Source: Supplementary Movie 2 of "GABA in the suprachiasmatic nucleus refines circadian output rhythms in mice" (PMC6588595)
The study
The SCN is the brain's central circadian clock, and almost all its neurons contain the transmitter GABA. The authors remove or block GABA signalling and record the clock protein PER2, intracellular calcium and neuronal firing in cultured SCN slices.

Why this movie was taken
It shows a cultured paired SCN slice from a fetal (embryonic day 19 or 20) VGAT-/- mouse, which lacks the transporter that loads GABA into synaptic vesicles. A companion movie shows wild type. Both panels are the same slice, on a multi-electrode dish; the regularly spaced dark spots are electrodes. Left (yellow): PER2::LUC bioluminescence, reporting PER2 protein, 59 min exposure. Right (green): fluorescence of the calcium sensor GCaMP6s, delivered by virus under a neuronal (synapsin) promoter, brighter when calcium rises, 2-3 s exposure. One frame per hour; the printed clock runs from 0 to 94 h. No scale bar; the 8 x 8 electrode grid occupies a 0.7 mm x 0.7 mm area.

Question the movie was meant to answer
How do PER2 and intracellular calcium behave over several days, and across the slice, in an SCN without VGAT?

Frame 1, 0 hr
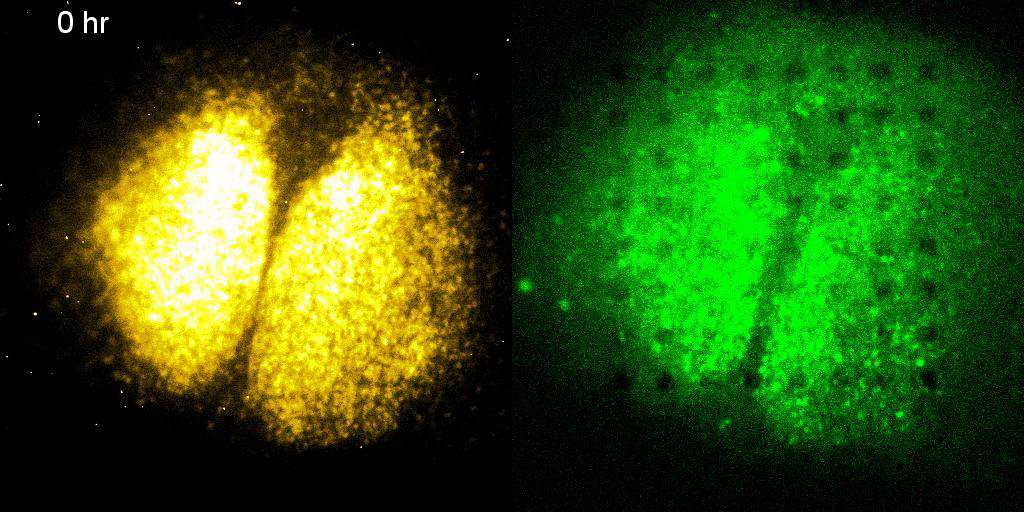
The slice holds both suprachiasmatic nuclei, two dense lobes of neurons separated by a narrow midline cleft. In each neuron, CLOCK and BMAL1 drive *Per* and *Cry* transcription, and the PER and CRY proteins accumulate and repress it, giving a cycle of about 24 h. Membrane excitability and calcium follow this clock and feed back on it through CREB. In wild-type SCN, calcium usually peaks several hours before PER2, and coupling through peptides such as VIP keeps cells synchronised in an ordered spatial wave. Here the neurons cannot load GABA into vesicles, so the movie tests which of these rhythms need vesicular GABA release.

At 0 h both nuclei contain abundant PER2, so the lobes formed and express the clock protein without VGAT. PER2::LUC is strongest in one nucleus, especially its medial part, while the partner is dimmer and grainier, with single cells resolvable. GCaMP6s is also high, concentrated along the medial flanks of both lobes, with scattered bright cell bodies laterally. The stronger nucleus may be at a different phase or simply thicker, and uneven viral expression could also shape the calcium pattern. PER2 integrates an hour, whereas calcium is a snapshot of seconds, so one frame cannot establish phase or synchrony.

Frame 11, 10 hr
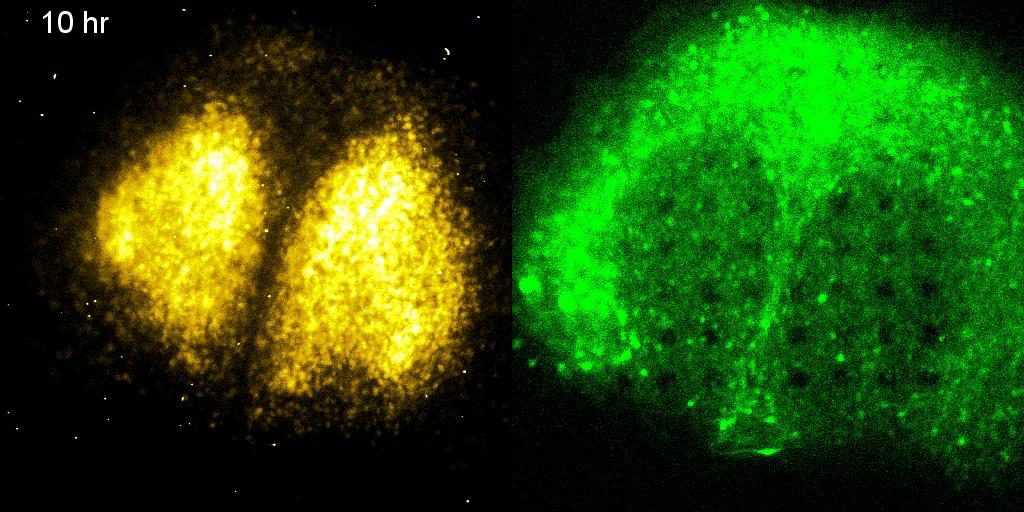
Between 0 and 10 h, both nuclei pass through a circadian PER2 peak while calcium inside them falls. PER2 in the initially stronger nucleus crests at about 2-3 h and then fades. Its partner crests at about 4-5 h, medially first, with its lateral cells rising until about 7 h, and is the brighter one by 9-10 h. The 0 h mismatch thus partly reflects a phase lag, but the stronger nucleus also crests higher, so more signal, as in thicker tissue, probably contributes. GCaMP6s drops by 2 h, then sinks until the medial flanks barely stand out, so calcium leads PER2 even without VGAT.

That decline is interrupted at 4 h, when dorsal and lateral hypothalamic neurons surge and are quiet again by 5 h. A stronger surge comes at 10 h: the surround and fibre-like processes along the midline are bright, while the nuclei stay comparatively dark and PER2 shows no matching jump. These look like network bursts, probably excitatory activity unchecked by GABA. A separate 30-minute fast recording of this slice shows full bursts every 2-5 min, mostly lasting 4-8 s, so the hourly frames probably catch a few of many.

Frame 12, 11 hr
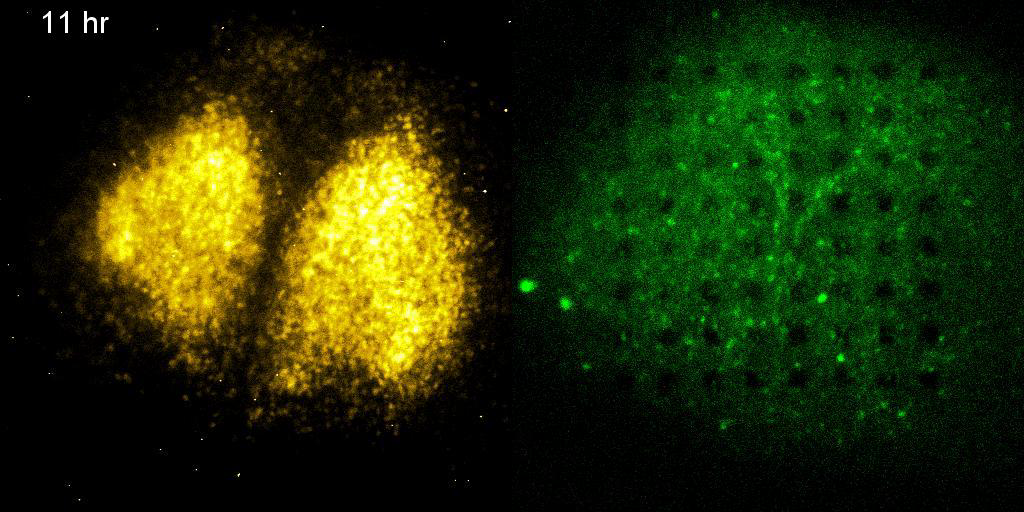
The calcium surge around the SCN was transient. By 11 h the dorsal and lateral hypothalamic neurons have lost about three-quarters of their signal, and the bright midline processes are reduced to faint strands. Such a rapid, collective fall fits the end of a network burst better than a circadian decline or a lasting change in GCaMP6s expression. Probably many neurons fired together, then calcium pumps and exchangers cleared the load. In the fast recording of this slice, calcium returns to baseline within about 20 s, so the 10 h burst probably ended long before this frame.

The nuclei fall too, by about 40%, so they were less affected than the surround but not spared. Part of that is probably scattered light; some SCN neurons or processes may also have joined. What remains is low, as expected near the trough of their own rhythm. Two round cells beyond the leading nucleus shrink in signal but stay brighter than their neighbours, perhaps because they express more sensor.

PER2 continues its decline, and the lagging nucleus remains brighter. The burst therefore caused no immediate PER2 jump, although CREB-driven synthesis would probably need longer to show.

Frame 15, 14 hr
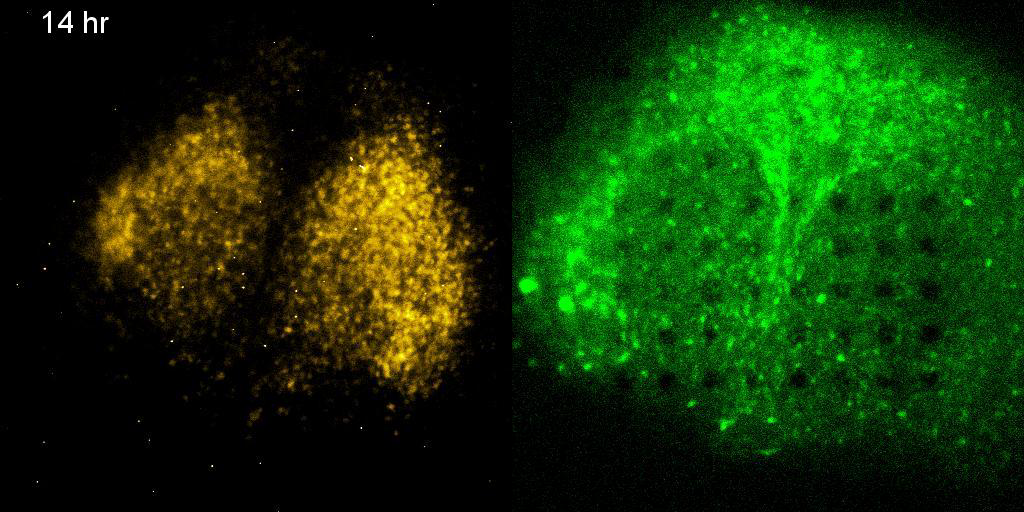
The PER2 rhythm is now in its steep falling phase, while the tissue around the clock keeps bursting. PER2 falls every hour in both nuclei. The leading nucleus dims further, especially ventrally and medially, keeping most signal dorsally and at its lateral tip. Its partner fades first along the medial edge and stays brightest laterally. The phase lag and a roughly medial-to-lateral order therefore persist without vesicular GABA release. Underneath, *Per2* transcription is probably repressed while casein kinase-tagged PER2 goes to the proteasome.

Calcium outside the nuclei surges at 12 h, is low again at 13 h except in midline processes, and surges at 14 h, strongly in dorsal tissue and beside the leading nucleus. The 10 h event was thus one of a series. Its on-off pattern probably reflects faster bursting sampled hourly, not a two-hour rhythm. The nuclei brighten only modestly, perhaps partly from scattered light, and PER2 keeps falling smoothly, so these bursts do not visibly disturb the clock.

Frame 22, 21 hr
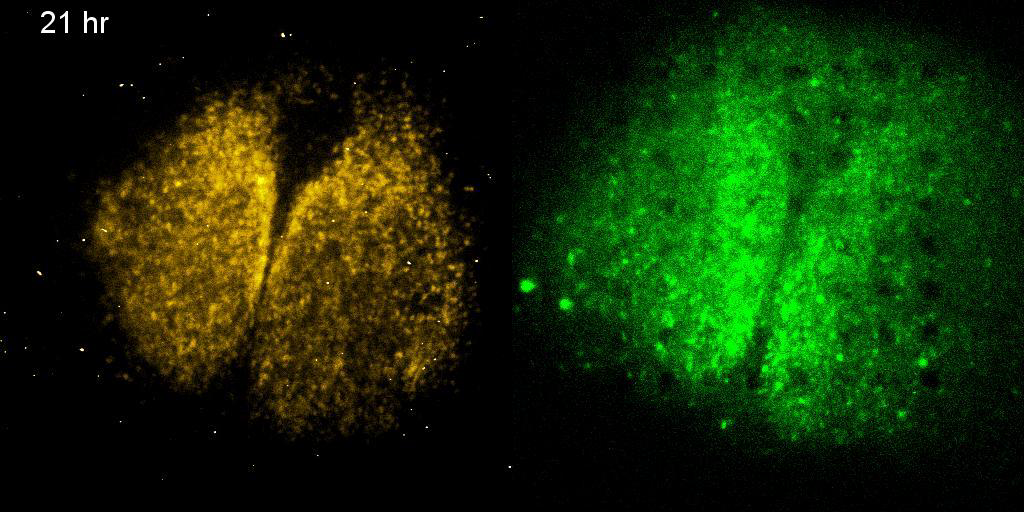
The SCN passes through its PER2 trough and starts a second cycle, so the molecular clock turns over without vesicular GABA release. PER2 in the leading nucleus bottoms out at about 16 h. By 18 h it is reappearing along both medial edges, while the partner's lateral cells are still dimming. The rise then spreads through the leading nucleus, which is the brighter one again by 21 h, so both the phase lag and the medial-first order carry over. Repression has probably lifted as PER and CRY degraded, letting CLOCK and BMAL1 restart *Per2* transcription. The thin, sharp medial rims might include cells lining the ventricle as well as SCN neurons.

Bursting around the nuclei continues and is strongest at 19 h. By 21 h the surround is quiet, yet calcium stays high along both medial flanks, so this looks like the SCN's own circadian rise. Those bursts obscure its onset, so its lead over PER2 cannot yet be measured.

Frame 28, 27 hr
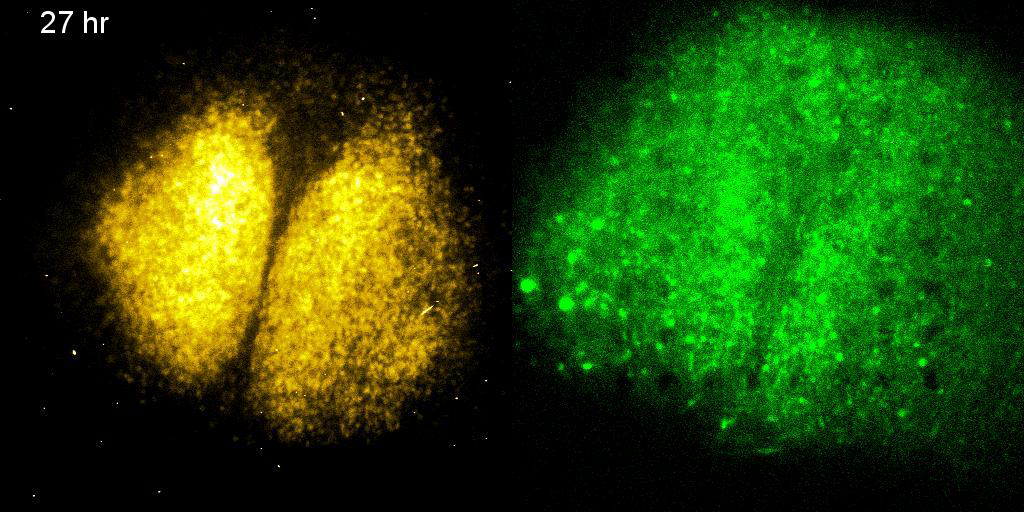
Both nuclei climb toward their second PER2 peak while their calcium wave moves off the cleft. PER2 rises every hour, the leading nucleus staying ahead and becoming most intense dorsomedially. The sharp medial rims, prominent at 21-22 h, no longer stand out by 27 h: their PER2 has levelled at about 25-26 h while the interior still climbs, as expected if the rim cells cycle earlier. Newly made PER2 is probably accumulating faster than it is degraded.

Comparing only hours when the surround is quiet, calcium in the rims is already falling by 21-22 h and clearly lower at 25-26 h. The leading nucleus's medial interior crests at about 22-24 h and has only begun to dip, while the partner's is still high. PER2 in the leading interior is still rising at 27 h, so calcium crests at least three to five hours before it; their normal order survives without VGAT.

Surrounding neurons surge again at 23-24 h and more widely at 27 h, without visibly deflecting PER2. The bright cells beyond the leading nucleus dim sharply at 25 h and recover by 27 h, so they are live cells with fluctuating calcium.

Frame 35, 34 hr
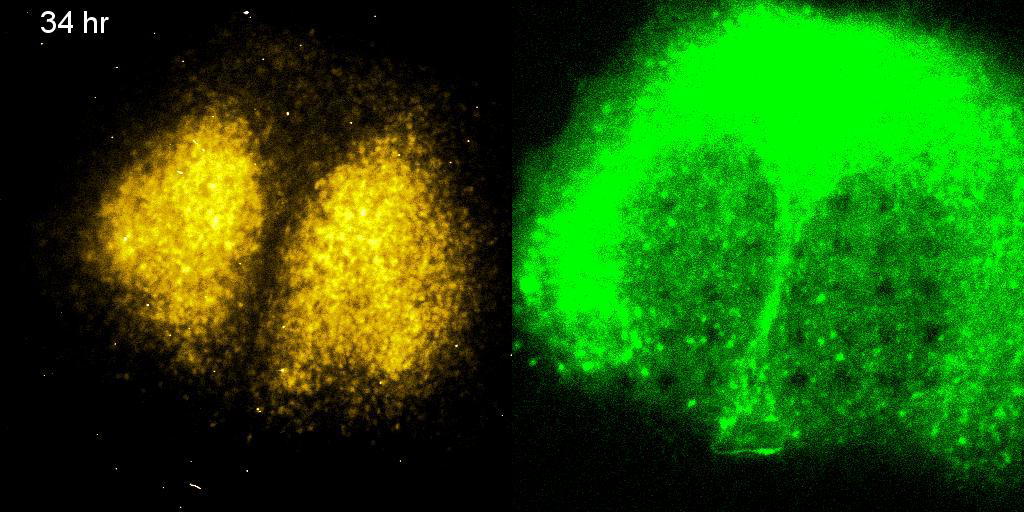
The two nuclei pass through their second PER2 peak in the same order as the first, without vesicular GABA release. PER2 in the leading nucleus crests at about 28 h, then falls, with its medial and ventral cells dimming first. Its partner crests at about 30-31 h, with its lateral cells brightening until about 32-33 h, and matches it by 34 h, while its own medial edge recedes. Over the cycle as a whole the partner runs only about an hour late; its late lateral cells make it look later. Comparing the leading nucleus's crests gives a period near 25 h. Repression has probably caught up with *Per2* transcription, leaving degradation to dominate.

In quiet hours, calcium is still raised along both medial flanks at 28 h but almost level with the rest by 32-33 h, so it declines around the PER2 crest.

The surrounding neurons burst at 29-30 h and again at 34 h, when the nuclei stand out as low-calcium islands beside bright midline processes. The bright lateral cells largely rise and fall with these bursts, so they probably belong to that network.

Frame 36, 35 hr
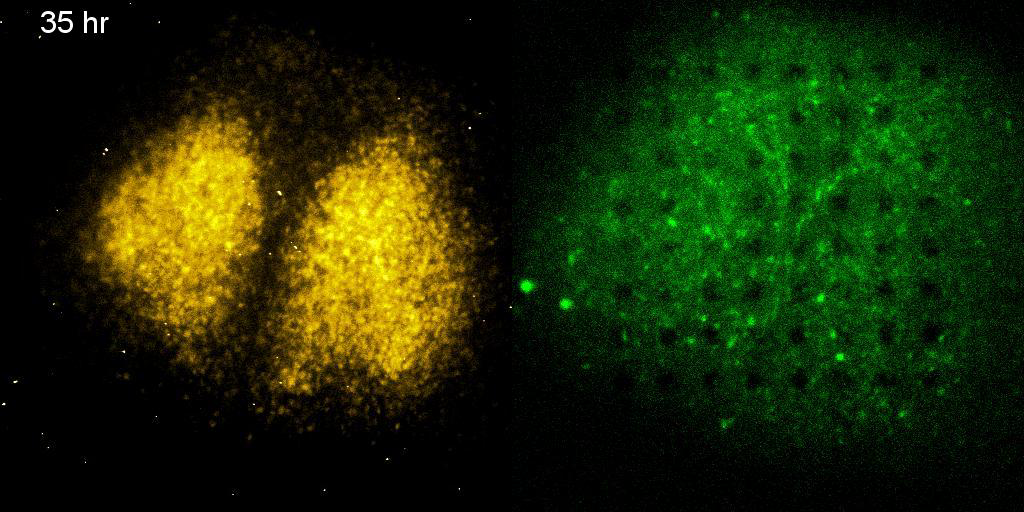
The network burst around the clock has ended, and calcium in the surrounding neurons is back to baseline. Dorsal and lateral hypothalamus, saturated at 34 h, is now about as dim as the nuclei, and the broad midline band has shrunk to thin, beaded processes that diverge dorsally along the medial shoulders of both nuclei. Probably synchronized firing stopped and pumps and exchangers cleared the calcium, as after earlier bursts.

Most bright lateral cells dim too, supporting their membership in that network. Two round cells beyond the leading nucleus also shrink strongly in signal but stay brighter than the rest, perhaps because they are rich in sensor.

Inside the nuclei, calcium falls by about half. Some of that is probably lost scattered light, and some may be burst calcium in SCN neurons or processes, so it need not mark a circadian decline; with the surround quiet, neither medial flank stands out clearly, consistent with the calcium trough.

PER2 falls by a similar small step in both nuclei, continuing a decline that the leading nucleus began first. A huge swing in surrounding calcium thus again leaves PER2 without an immediate response.

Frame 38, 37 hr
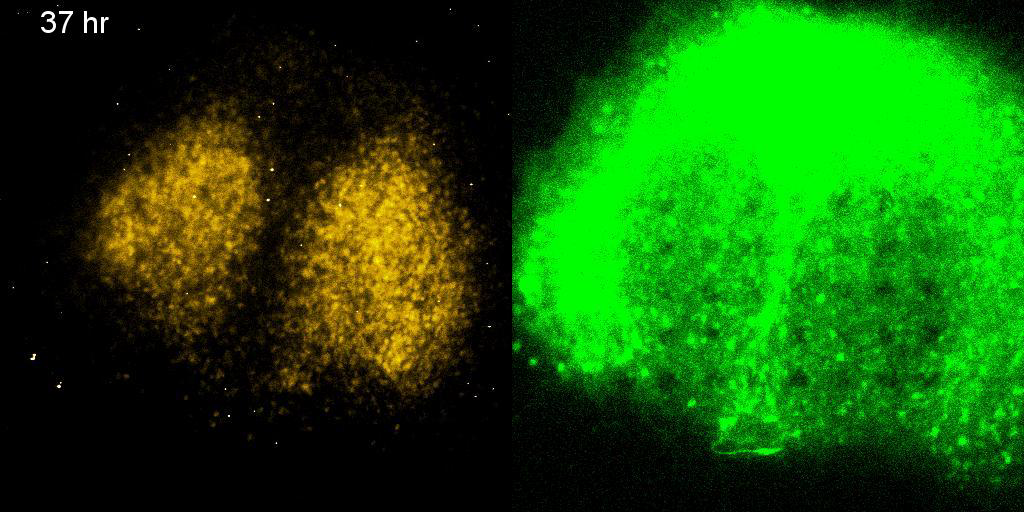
Both nuclei are well into the falling phase of their second PER2 cycle. PER2 drops every hour through 37 h. The leading nucleus is further down, while its partner keeps most PER2 laterally as its medial and ventromedial cells fade, repeating the first cycle's order without vesicular GABA release. Degradation is probably outpacing synthesis. The fall is equally smooth across quiet and bursting frames, so no single burst visibly drives it.

The surrounding network is quiet at 36 h, apart from slightly brighter midline processes, then surges at 37 h. Calcium saturates the sensor signal dorsally and beside the leading nucleus, and fills the midline down to a fine process bridging its ventral end. The nuclei remain relatively low, but signal inside them about doubles and many cell-sized spots brighten, some of them in the same places as in earlier bursts. Scattered light alone would not readily produce that texture, so some SCN neurons, or processes running among them, probably join the burst.

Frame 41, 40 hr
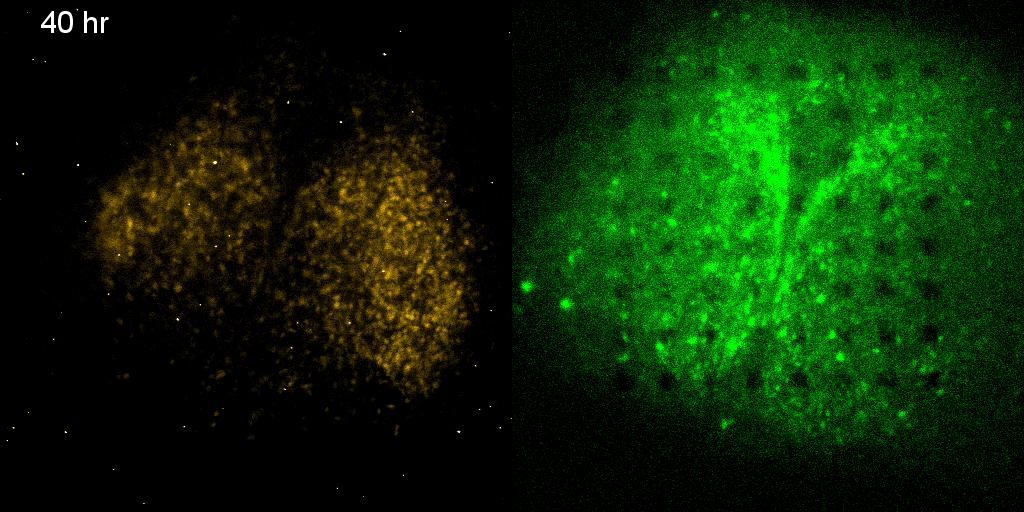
Calcium in the SCN begins its next daily rise while PER2 is still falling, so the calcium-first order carries into another cycle without vesicular GABA release. The surround is no longer saturated at 38 h but dorsal tissue is still raised then and again at 39 h, probably separate or fading bursts caught at different stages. By 40 h the surround is nearly quiet, yet calcium is high in the leading nucleus's dorsomedial and ventromedial cells and along the partner's medial edge, while the partner's lateral interior stays low. This pattern fits a medial-first circadian rise, probably driven by increasing excitability and calcium entry, better than leftover burst calcium. Some midline strands I assigned to the burst network therefore probably belong to these medial rims.

PER2 drops every hour. The leading nucleus keeps a faint dorsal and lateral remnant, and its partner remains brightest laterally, as degradation probably continues to outpace repressed synthesis.

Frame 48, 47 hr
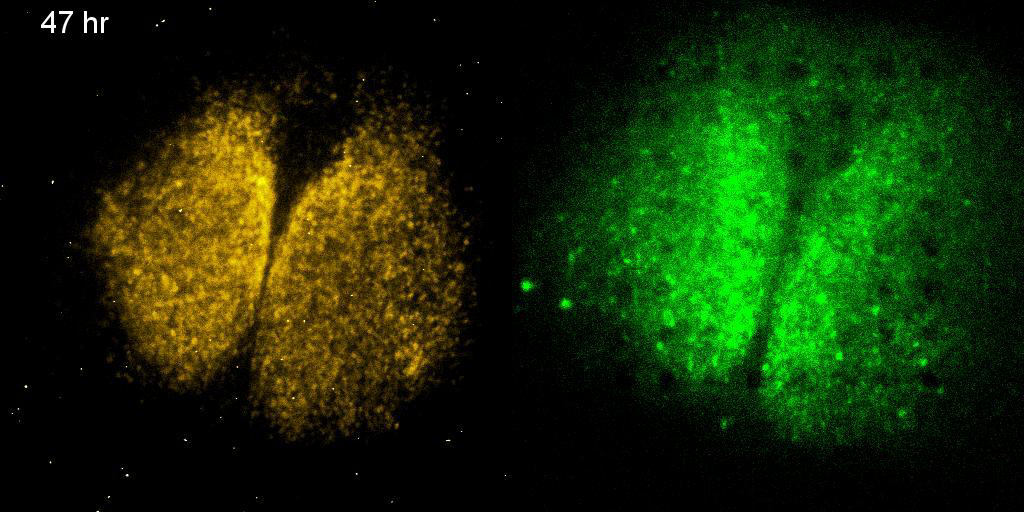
The SCN turns from its PER2 trough into a third cycle, as calcium and PER2 spread outward from the midline without vesicular GABA release. PER2 in the leading nucleus bottoms out at about 41 h, roughly 25 h after its previous trough, matching the period estimated from its crests. Both medial rims brighten first, at 41-42 h, while the partner's lateral cells are still losing PER2. The leading interior fills quickly from 44 h, and its partner follows more slowly. Repression has probably lifted in medial cells first, restarting *Per2* transcription.

Calcium moves ahead of this. At 40 h it hugs the cleft; by 44-47 h those edges have dimmed and broader bands of high calcium lie deeper in both nuclei, while rim PER2 keeps rising. Because GCaMP6s is neuronal, the earlier calcium rim suggests that the medial rims include neurons, not just ventricle-lining cells.

Surrounding neurons burst more weakly at 41 and 46 h. Calcium inside the nuclei stays high in the quiet hours between, so it reflects the SCN's own daily rise.

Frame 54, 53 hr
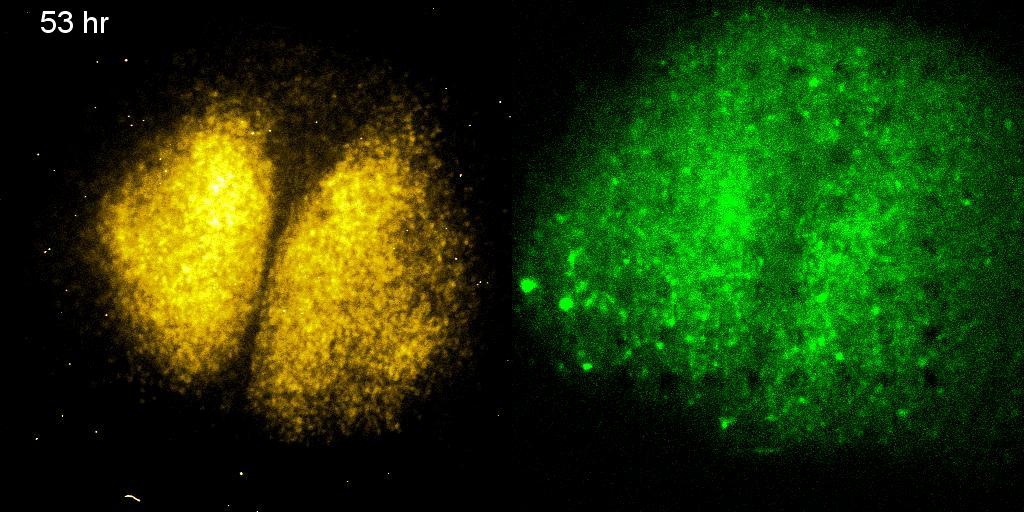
The leading nucleus nears its third PER2 peak while calcium in both nuclei is already falling, so the clock's internal order holds for another cycle without vesicular GABA release. PER2 rises hourly in both, but the leading nucleus's gain from 52 to 53 h is small. It is most intense dorsomedially, as at 27 h, which fits a period near 25 h. Its partner is still filling in, dorsally and medially first. Their interiors again overtake the medial rims, as PER2 synthesis probably outpaces degradation.

The broad calcium bands of 47-48 h fade, and at 52 h, with the surround quiet, the leading nucleus retains mainly a dorsomedial focus. The partner's remaining calcium lies farther from the cleft, consistent with a continuing medial-to-lateral wave.

Surrounding neurons burst modestly at 50-51 and 53 h. The two round lateral cells also swell in signal at 51 and 53 h and shrink at 52 h, so they appear to participate in the network.

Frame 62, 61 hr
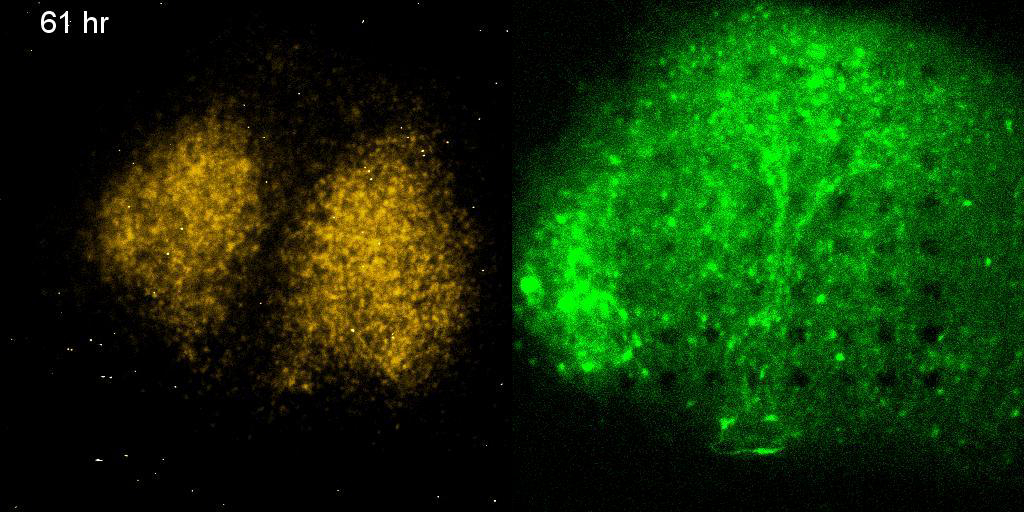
The SCN passes its third PER2 peak and enters another falling phase, still without vesicular GABA release. PER2 in the leading nucleus crests at about 53 h, roughly 24-25 h after its previous crest, then falls steeply after 58 h. Its partner crests at about 54-55 h, with its lateral cells holding high PER2 until about 57-58 h, and draws level at 59 h and brighter by 60-61 h. In both, medial and ventral cells fade first, so the roughly one-hour lag and the spatial order persist as degradation probably overtakes repressed synthesis.

Calcium in both nuclei sinks from broad bands at 54 h to near trough by 57-60 h. Against this decline, the beaded midline strands brighten gradually from 57 to 60 h while the surround is quiet. They were similarly visible at 35-36 h, about one cycle earlier, which supports a circadian component, perhaps from the early-phased medial rims.

At 61 h a burst engages dorsal tissue and a dense neuronal cluster lateral to the leading nucleus, and PER2 simply continues its decline.

